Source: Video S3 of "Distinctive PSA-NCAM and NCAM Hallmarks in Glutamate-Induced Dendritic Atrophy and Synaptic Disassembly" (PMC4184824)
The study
The authors expose cultured hippocampal neurons from embryonic Wistar rats to 5 µM glutamate for 3 minutes, wash it out, and follow dendrites, synaptic markers and NCAM/PSA-NCAM over the next hours.

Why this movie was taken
It is the control for a live-imaging comparison with glutamate-treated neurons (Video S4). The general part of the caption mentions glutamate, but its last sentence says this series shows control neurons; controls in the study received vehicle and the same washes. No treatment label is visible in the two frames checked. Neurons were transfected with GFP at 7 days in vitro and used at 12–13 days; GFP fills the cytoplasm and is shown here in grey. Single confocal optical sections through the neurite plane, 60× objective, 1.7 zoom. One panel. Images were taken every 5 min for 3 h; the printed clock runs from 2 h to 5 h after treatment. Some movie frames are repeats. No scale bar is visible in those two frames.

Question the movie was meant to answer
How do the GFP-filled projections of control neurons look over these 3 hours, and does their appearance change?

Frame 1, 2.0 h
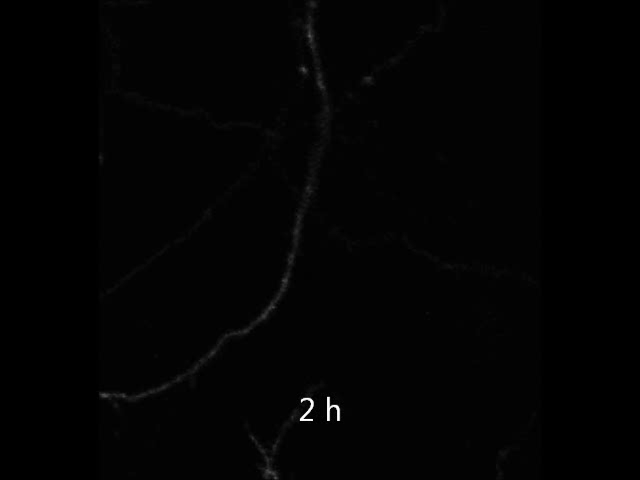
These cultured hippocampal neurons, about two weeks old, are at an age when dendrites and axons are forming a synaptic network. Microtubules hold each process open and carry cargo along it, actin shapes spines and filopodia, and ion pumps control its volume. In other work, excess glutamate drives sodium, chloride, calcium and water into dendrites, and calcium can destabilise the cytoskeleton, so a smooth shaft may swell into beads or break up. The study asks how a brief glutamate pulse affects dendrites and NCAM/PSA-NCAM; this control should show how processes behave after vehicle and washes alone. GFP reports only cytoplasmic shape and continuity, not NCAM, synapses or calcium.

Two hours after treatment, the main process looks intact: its cytoplasm runs unbroken across the field, gently curved, with no string of swellings. It is probably a dendrite, though nothing here marks it as one, and few side protrusions are resolved. Much fainter, thinner neurites run around it, probably axons or fine branches, and a forked process at the field edge joins a brighter, irregular expansion. Two small bright spots beside the main process could be varicosities or tips. Gaps in the faint neurites need not be breaks, because one optical section misses cytoplasm above or below it.

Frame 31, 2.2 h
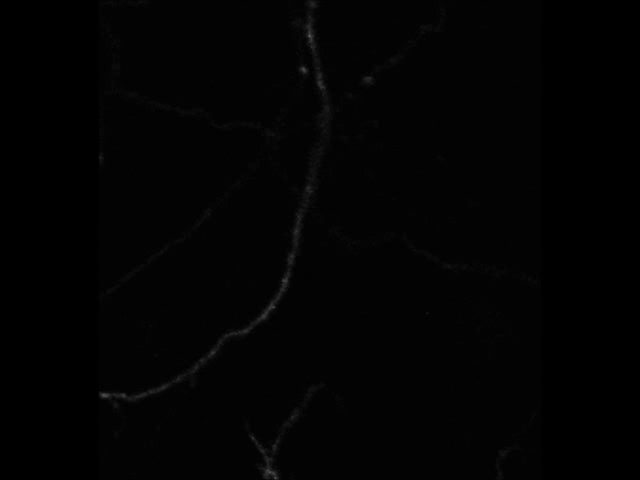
Nothing new can be learned here about how the neurites behave over time, because the 2.0 h picture is shown again without its clock. The main process, its bends, its faint short side protrusion and the two bright spots beside it match exactly because they are the same record. This is therefore no evidence that the shaft held steady, that the spots were stationary, or that the forked arm failed to grow over these roughly ten minutes. Spines and filopodia could have been remodelled by actin, and cargo could have moved, without leaving a trace here.

What the picture adds is anatomy. With the clock gone, the middle of the forked process's longer arm is uncovered. Its cytoplasm runs unbroken from the fork, thickens unevenly part of the way along, and ends in a faint stretch that bends to one side. The end could be a slender tip such as a small growth cone, or the place where the neurite leaves the optical section.

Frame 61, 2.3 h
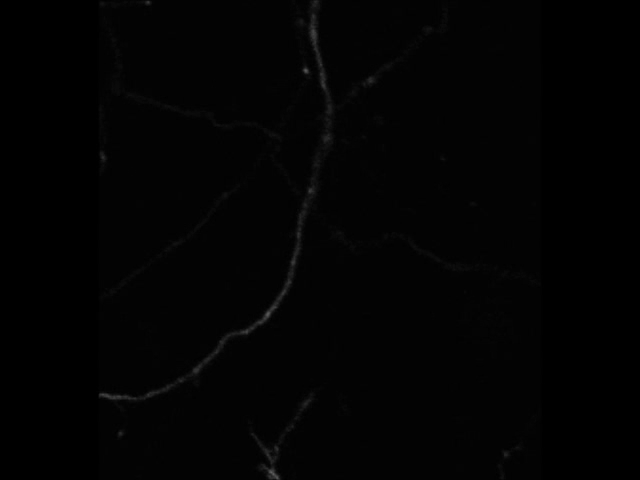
The main process still keeps its calibre and its bends, with unbroken cytoplasm and no string of swellings, as expected if its cytoskeleton and volume control are intact. A few spots along the shaft are brighter, including one at the base of the short side protrusion. That could be a little more cytoplasm at a branch or spine base, but isolated spots on an even shaft are not beading.

Thin neurites beside the main process are now easier to follow, while the end of the longer forked arm has faded. Opposite changes like these, with the whole field slightly displaced, suggest that the optical section has shifted, so the arm's apparent shortening is not good evidence of retraction.

One of the two bright spots now clearly sits along a thin neurite that continues past it toward the main process. It is therefore probably a varicosity rather than a tip. Whether this neurite joins the main process or only crosses it is unresolved, and GFP cannot show whether the varicosity is a synapse.

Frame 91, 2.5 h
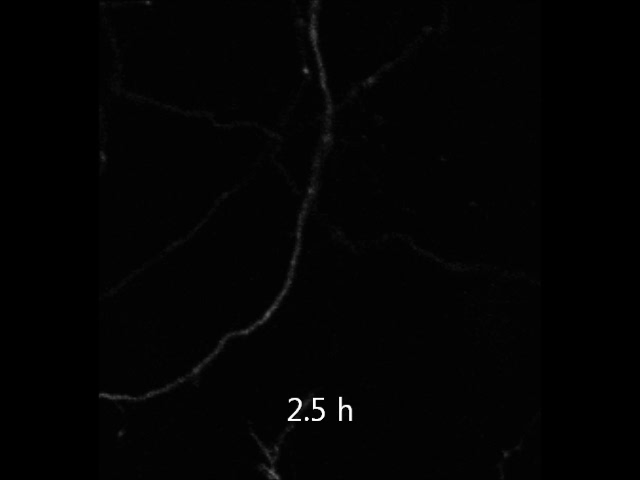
The neurites cannot be followed across this interval, because the 2.3 h image appears to be shown again with a clock added. The fine grain along the main shaft is nearly the same, with no displacement, whereas grain changes clearly between separate scans. So the unchanged calibre, kink and side protrusion, the bright spot at the protrusion's base, and the fixed places of the probable varicosity and its bright neighbour are not independent evidence of stability. Nor can they separate a fixed thickening from cargo that merely stood still for one scan.

The same limit applies to the longer forked arm. The clock hides its middle, and the faint trace at its far end is the one already seen, so it says nothing about growth or retraction. The processes have not dimmed together, which leaves no sign here of bleaching or of cytoplasm being lost. What the neurons did between 2.3 and 2.5 h is simply not shown.

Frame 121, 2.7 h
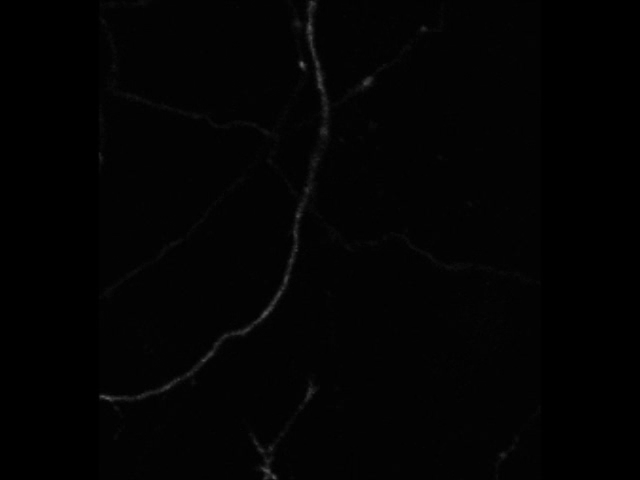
Material in the thin neurite beside the main process has begun to move. The bright spot there now lies a little more than one main-process width farther from the place where the thin neurites cross, while a fainter spot behind it on the same neurite and the probable varicosity have hardly shifted. It may be a small packet of cargo-laden cytoplasm, although a step this short is only modest evidence.

The longer forked arm now shows a broader, slightly splayed end, the shape expected of a small growth cone or a tip putting out filopodia, where dynamic actin would lie beyond the microtubule-supported shaft. It does not appear to have grown: allowing for a small field displacement, the end reaches about as far as the earlier faint trace. A focus shift that brought it into the section is the likeliest explanation.

The thin neurites and the probable varicosity are also sharper. One thin neurite lines up on both sides of the main process, so it probably crosses it rather than branching from it.

The main process keeps its kink and unbroken cytoplasm, with no beading. Its side protrusion is fainter, and the bright spot at its base no longer stands out, which focus or noise could explain.

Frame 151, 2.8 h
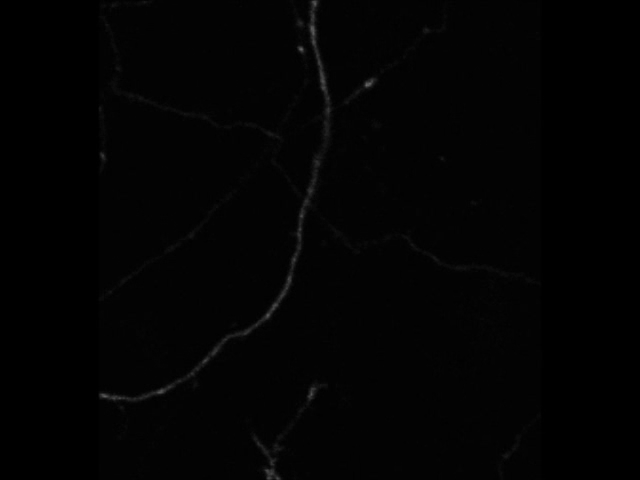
A small packet of cytoplasm is travelling along the thin neurite beside the main process, away from the place where the thin neurites cross. It has moved by about three main-process widths, continuing the shorter step seen at 2.7 h, while the probable varicosity, the main shaft and a fainter spot behind it have hardly changed relative to each other, so field displacement cannot explain it. It is probably a mobile varicosity or a cargo-filled swelling carried by microtubule motors.

The longer forked arm has also reshaped its tip: the forward-pointing protrusion has gone and a thin one now extends sideways, while the thicker end has not advanced. This supports an actin-driven growth cone sampling its surroundings, although a focus change could hide or reveal such fine protrusions.

The main process stays continuous and unbeaded, so local motility coexists with a stable shaft in these control neurons.

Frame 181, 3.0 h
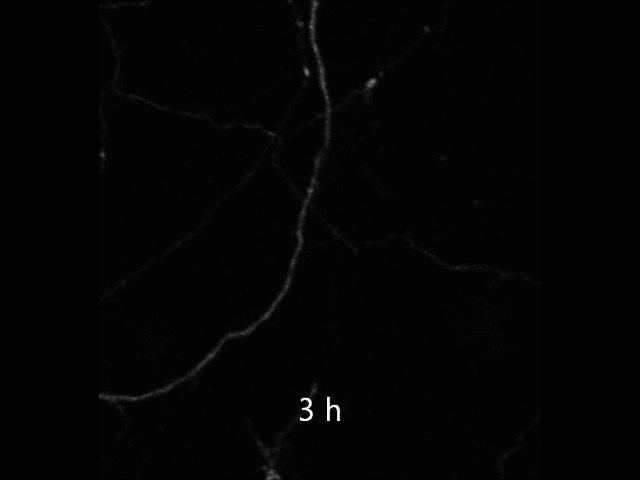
The mobile packet of cytoplasm has reversed. It has come back along its thin neurite by between four and five main-process widths, toward the place where the thin neurites cross, and now lies close to where it stood at 2.0 to 2.3 h. A smaller spot farther back on the same neurite has stayed put, so the packet is moving through the neurite rather than the whole neurite sliding. A run out and back fits cargo, such as a mitochondrion, that binds both kinesin and dynein. Its average speed looks slow for fast axonal transport, but pictures about ten minutes apart can miss pauses and further reversals.

The probable varicosity holds its place and shows a faint short extension to one side, perhaps a filopodium. The longer forked arm has lost its thin sideways protrusion without advancing. The fork is dimmer too, so a focus change could account for this as readily as actin-driven withdrawal.

The main process keeps its kink and calibre, still unbroken and unbeaded, so its shaft remains stable while material moves in the neurite beside it.

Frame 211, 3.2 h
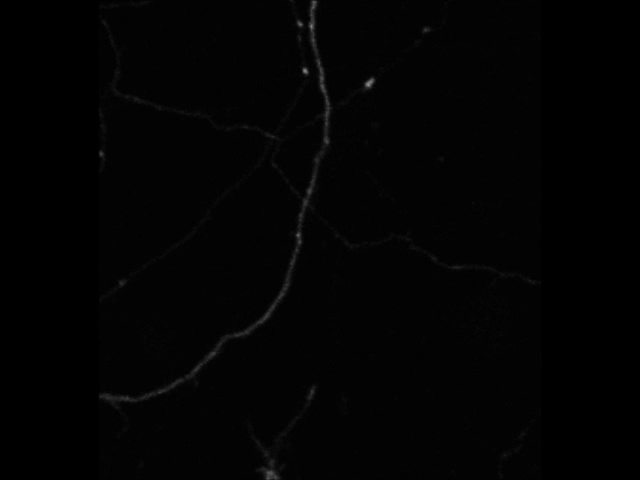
The mobile packet has paused: after its run out and back, it now keeps almost the same distance from the probable varicosity, and their small common displacement is field drift. It rests where it lay at 2.0 to 2.3 h, near a bend in its thin neurite, so this may be a favoured stopping place where cargo is anchored, although a brief excursion between pictures could be missed. The spot behind it has sharpened, and a small new spot lies just ahead of that one, perhaps a second swelling on the same neurite.

Another small bright spot has appeared far along the faint neurite that seems to continue beyond the crossing. The original packet is still in place, so this is not the same packet arriving; it may be another moving swelling, or a varicosity brought into focus.

The longer forked arm, uncovered by the clock, runs unbroken to a slender tip that has not advanced. The expansion at its base shows clearer short projections, perhaps actin-based, while the varicosity's faint extension is no longer visible. Focus could explain both.

The main process retains its kink, calibre and continuous cytoplasm, with only isolated brighter spots and no beading.

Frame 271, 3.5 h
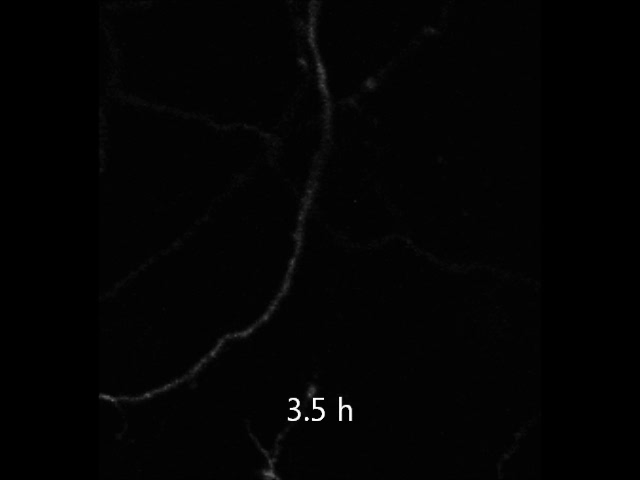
The mobile packet has left its resting place and moved away from the crossing, as it did at 2.8 h. Relative to the probable varicosity, it first went back along its thin neurite by about three widths of the main process in its sharp state, then recovered less than half of that distance. Such back-and-forth motion fits cargo carried by opposing motors; purified dynein and kinesin on one vesicle are enough to give runs, pauses and reversals (PMC10662051). GFP cannot identify the cargo. The spot that appeared far along the faint neurite at 3.2 h no longer stands out, so whether it moved on or left focus is unresolved.

The longer forked arm now ends in a rounded swelling with a very faint thread beyond it, and the swelling itself has not advanced. Cytoplasm may have gathered in a growth cone that is sampling rather than extending.

The main process keeps its kink and unbroken cytoplasm. It looks broader and dimmer, but its total signal has fallen rather than risen in most stretches and the thin neurites blur and fade too, so defocus is likelier than osmotic swelling; no beads have formed.

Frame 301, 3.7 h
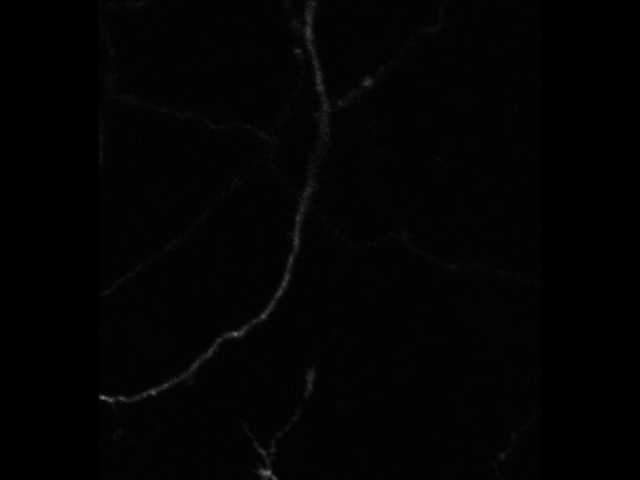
The longer forked arm seems to be filling its leading edge with cytoplasm. Its rounded swelling has become an elongated, thickened end that reaches about three main-process widths farther, while the fork below has barely moved. It now occupies the stretch where only a very faint thread lay at 3.5 h, so this fits engorgement, in which microtubules and cytoplasm follow a protrusion that actin laid down first. It is the first plausible advance of this tip, but a focus change that brought the thread into the section could look similar.

The mobile packet has moved back again, by nearly two main-process widths relative to the probable varicosity, away from the crossing and toward the stationary spot behind it, as expected of cargo under opposing motors. On the varicosity's own neurite, a stretch close to the main process now holds more cytoplasm than before; it may be another swelling on the move, or one brought into focus.

The main process is sharper in places, which supports defocus rather than swelling at 3.5 h. A brighter spot near its kink stands alone on a continuous shaft, so there is no beading.

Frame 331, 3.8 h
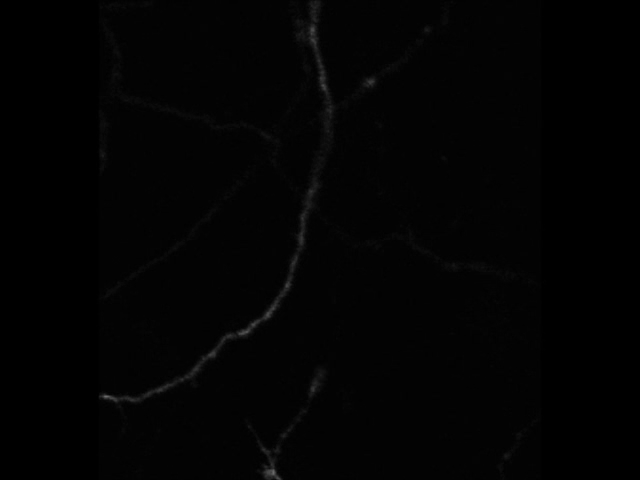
The packet in the thin neurite beside the main process has continued away from the crossing and come up beside the stationary spot without merging with it. Its former position is empty, and two soft swellings now lie about two main-process widths apart: the stationary one and, just ahead of it, what is probably the packet, some two to three widths from where it was at 3.7 h. Motor-driven travel toward an anchored swelling fits, though both are too blurred to prove that the nearer one is the same packet.

The longer forked arm keeps the reach it gained by 3.7 h, without clear further advance. Its shaft is straighter and more continuous, and its end leans slightly sideways with a broader, dimmer front. A growth cone spreading and steering with actin is plausible, as is slight defocus of the tip.

On the probable varicosity's neurite, the extra cytoplasm near the main process has gone. A spot shows again at the bend on the far side, where one was visible from 2.3 to 3.2 h, so it is probably a fixed swelling returning to focus rather than material that has passed the varicosity.

The main process keeps its kink, short protrusion and continuity. Its bright spots have changed again without growing into beads, so noise or focus explains them better than swelling.

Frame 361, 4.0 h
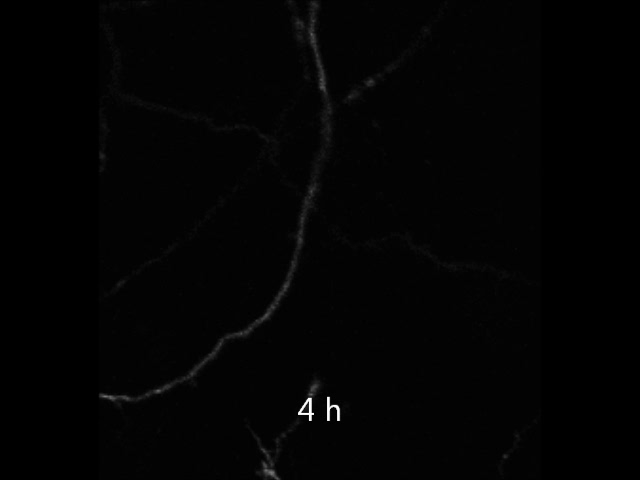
Cytoplasm has been redistributed along the probable varicosity's neurite. An elongated swelling now lies between the varicosity and the main process, where material had also stood at 3.7 h but not at 3.8 h. It could be a swelling that travels, or one that left and re-entered focus. The spot at the bend on the far side is a little fainter and has not moved.

Beside the main process, the packet has paused next to the stationary spot: two neighbouring swellings are still separate by about two main-process widths. Cargo held next to an anchored swelling would look like this.

The longer forked arm has lost its dim, splayed front, and its visible end sits roughly one main-process width farther back, although the fork has barely moved. A growth cone withdrawing part of its leading edge is plausible, as is defocus. At its base, the irregular expansion has become more splayed and spiky, and the nearby shaft bends more, perhaps through actin-driven remodelling.

The main process is smooth and continuous. The brighter spot near its kink has gone rather than growing, so beading is still absent two hours into the clock's second-to-fifth-hour series.

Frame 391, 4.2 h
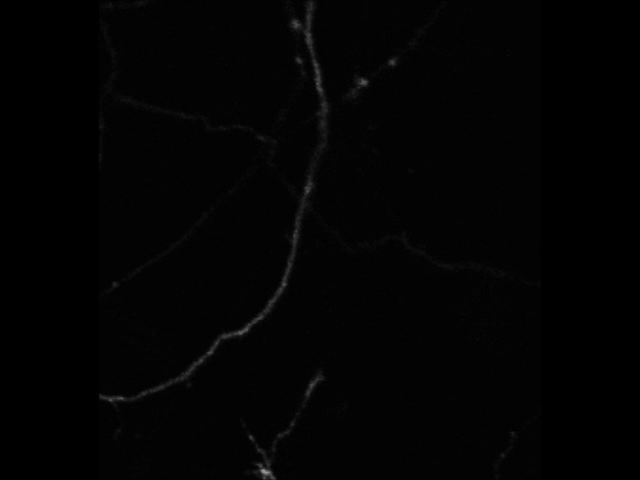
The clearest change is a new compact bright swelling on the probable varicosity's neurite, about six main-process widths beyond the varicosity and well short of the bend where a spot was seen before. The varicosity has kept its place, and the elongated swelling on the side toward the main process now trails up to it, with less signal farther back. The new swelling could be arriving cargo or a young bouton; in other hippocampal axons about a fifth of inhibitory boutons come and go over hours (PMC3693093). Nothing here marks a synapse.

In the thin neurite beside the main process, a compact spot now lies about seven main-process widths from the stationary spot. It has probably left the stationary spot's side and travelled four to five widths toward the crossing. The stationary spot is brighter, so some of its material or its focus has changed too.

The longer forked arm is probably still sampling with its tip. Now uncovered, it runs unbroken to an end that bends sideways into two short prongs, a shape expected of a small actin-rich growth cone. Its visible reach is about one main-process width greater than at 4.0 h, but sharper focus could explain that.

The main process stays continuous and unbeaded. Its side protrusion ends in a small dot with no visible link to the shaft, perhaps a spine head on an unresolved neck.

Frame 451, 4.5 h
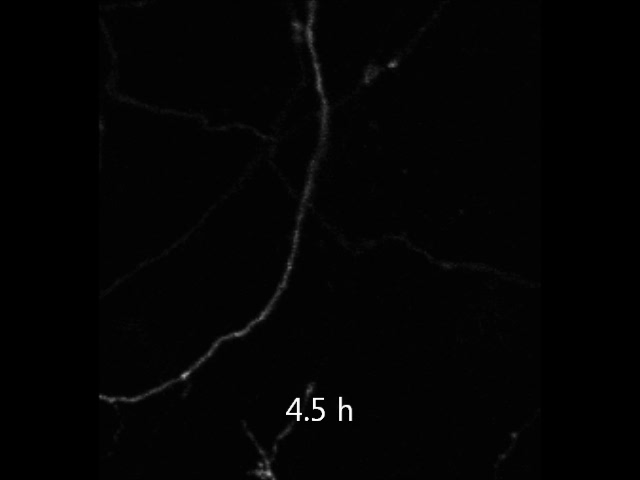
Cytoplasm is creeping outward along the neurite across the main process. The inner swelling, which at 4.2 h trailed up to the varicosity's place, has moved about two main-process widths beyond it and become broader, dimmer and irregular, while the compact outer swelling has stayed still. One swelling can therefore move while its neighbour is anchored, which a change of focus alone would not produce.

The packet beside the main process has closed stepwise on the stationary spot until the two nearly touch. This progressive approach makes renewed motor-driven return more likely than a focus effect.

The longer forked arm is probably withdrawing its leading tip. Its two prongs first became one sideways point, and now that bend is gone, leaving a blunt end about two main-process widths short of its 4.2 h reach while the fork has stayed put. Actin-based protrusions that fail to anchor are commonly pulled back this way, although the dimmer tip could partly be out of focus.

The main process is unbeaded. Its side protrusion looks longer, and one bright spot stands at its base, where a spot was also seen at 2.3 h; cytoplasm may gather there from time to time.

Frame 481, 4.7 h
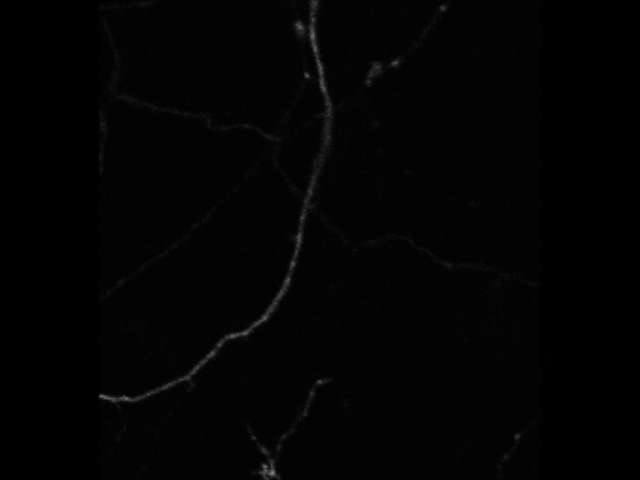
The longer forked arm has probably put out a new leading protrusion. Its shaft ends almost where the blunt tip lay at 4.5 h, after allowing for drift, but a slender extension two to three main-process widths long now turns sharply sideways. This fits an actin-rich growth cone probing in a new direction after withdrawal, although sharper focus could have revealed a protrusion already there.

In the thin neurite beside the main process, the close pair now looks like one bright swelling with a dimmer tail, and a compact spot lies some nine main-process widths away, toward the crossing, near the bend where the packet rested at 3.0 to 3.2 h. The packet may have run back there, but a different spot is just as possible because the tail could still be the packet. Across the main process, the inner swelling has stopped creeping outward and trails a small knob at the original varicosity's place, while a bright spot has appeared much farther out.

The main process remains continuous and unbeaded. The bright spot at its protrusion's base has faded again and the protrusion looks short and hooked, so whatever gathered there did not last.

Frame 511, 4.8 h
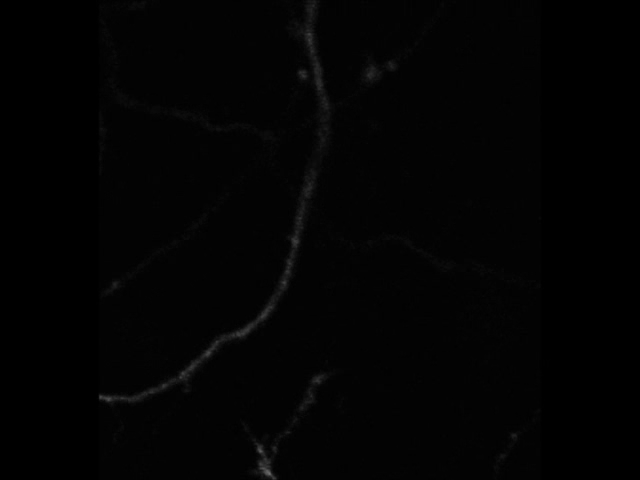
The longer forked arm is probably still extending its new sideways protrusion. Measured from the fork, its shaft end has hardly moved, but a very faint thread now runs about two main-process widths beyond the 4.7 h reach. The shaft behind it looks thicker and more uneven. This fits a growth cone with cytoplasm gathering behind an actin-led protrusion. Because most processes are softer now, defocus could account for the thickening, though less easily for the longer thread.

Beside the main process, the small spot has stayed put after allowing for field drift, so that packet has paused. It is broader and brighter, while the compact swelling behind it has nearly faded. Cytoplasm could have passed between them, but their opposite changes could also reflect uneven focus. Across the main process, both swellings hold position; the far-out spot is gone.

The main process looks wider and dimmer, as at 3.5 h, more likely from defocus than osmotic swelling. It stays continuous and unbeaded.

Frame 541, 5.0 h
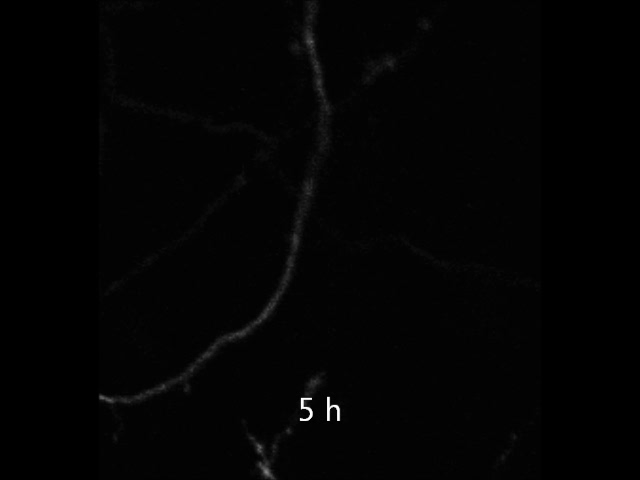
The longer forked arm has probably withdrawn the sideways protrusion it was extending at 4.8 h. Its tip again points forward, bluntly, about two main-process widths short of the faint thread's end, while the fork has hardly moved. The probe was therefore short-lived at best, as expected of unanchored actin protrusions, though the dimmer tip may be partly out of focus.

Beside the main process, the small spot has left its place and a dim one now lies about four widths back, away from the crossing. Reversal of the packet is likely, but advance of the swelling behind it would look similar. Across the main process, the inner swelling has spread up to the outer one, so the two now look like one elongated, dimmer swelling, and a spot has reappeared farther out, close to the bend.

The main process ends the series with its kink and continuity, without beading; its softer, wider outline persists with the general blur. In this control field, a stable shaft coexisted for three hours with apparent cargo motility and tip probing in finer neurites.

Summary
These neurons keep long processes open with microtubules and steady volume control, while actin reshapes tips and side protrusions and motors carry cargo. GFP shows only the resulting cytoplasmic shape. From 2.0 to 5.0 h, the main process, probably a dendrite, kept its course, kink and continuity without beading. It looked broader and dimmer from about 3.3 to 3.8 h and from 4.8 h, along with other softened neurites, so defocus is likelier than swelling. The movie shows one picture about every ten minutes, and those at 2.2 and 2.5 h repeat the ones before them.

Finer neurites were livelier. Beside the main process, a packet of cytoplasm ran away from the neurite crossing by 2.8 h, came back by 3.0 h, rested until 3.2 h, then withdrew unevenly until it stood beside a stationary swelling at 3.8 to 4.0 h. A spot moved out at 4.2 h and back by 4.5 h; later identity is uncertain. On the neurite across the main process, a new swelling appeared beyond the varicosity at 4.2 h and stayed, while an irregular inner swelling crept toward it and seemed to join it by 5.0 h. The longer forked arm had a splayed end at 2.7 h, a rounded one at 3.5 h and two prongs at 4.2 h, was blunt at 4.5 h, probed sideways at 4.7–4.8 h, then was blunt again at 5.0 h. This resembles a sampling growth cone, with little net advance.

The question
The control projections remain continuous, and the main shaft shows no progressive beading, fragmentation or retraction; smaller parts do change. The frames at 2.0, 2.7, 4.2 and 5.0 h show the preserved shaft, while those at 2.7, 3.5, 4.2 and 5.0 h show the changing forked tip. Unevenness of signal along the shaft did not rise over the series, whereas in the companion glutamate movie it rose about fourfold, with strings of beads forming between about 3.0 and 3.5 h. The movie therefore answers the question clearly for the main process in this field, but only partly for thin neurites and protrusions, where one shifting optical section can mimic growth or loss and the clock sometimes covers the forked arm. It does not show the first two hours, NCAM or synapses, and one field of each kind cannot establish a glutamate effect.

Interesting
The packet beside the main process moved both ways and rested more than once near the same bend. It may be a mitochondrion or other cargo distending a thin neurite, with a favoured anchoring place there. I am fairly confident of the movement up to 3.7 h, not of the cargo. Imaging a mitochondrial marker with GFP every few seconds, with and without microtubule disruption, would test this.

The inner swelling across the main process was irregular as it crept outward. Growth-cone-like actin waves travel along young hippocampal neurites at about 2–3 µm/min (PMC5741660); without a scale bar no speed can be compared, and exchange of material between boutons is another explanation. Confidence in the creep is moderate, in its cause low. An actin reporter together with a synaptic marker would separate them.

The forked arm repeatedly reshaped its tip with little net advance, and its shaft, nearly straight at 2.7 h, was sharply bent near the fork at 4.2 h and still bent at 5.0 h. It may be a growth cone that fails to stabilise its probes while tension or local adhesion changes behind it. I am fairly confident of the bend, moderately of the probing, because focus contributes. Z-stacks with an actin reporter and a microtubule-tip marker, and laser cutting to measure recoil, would test these.

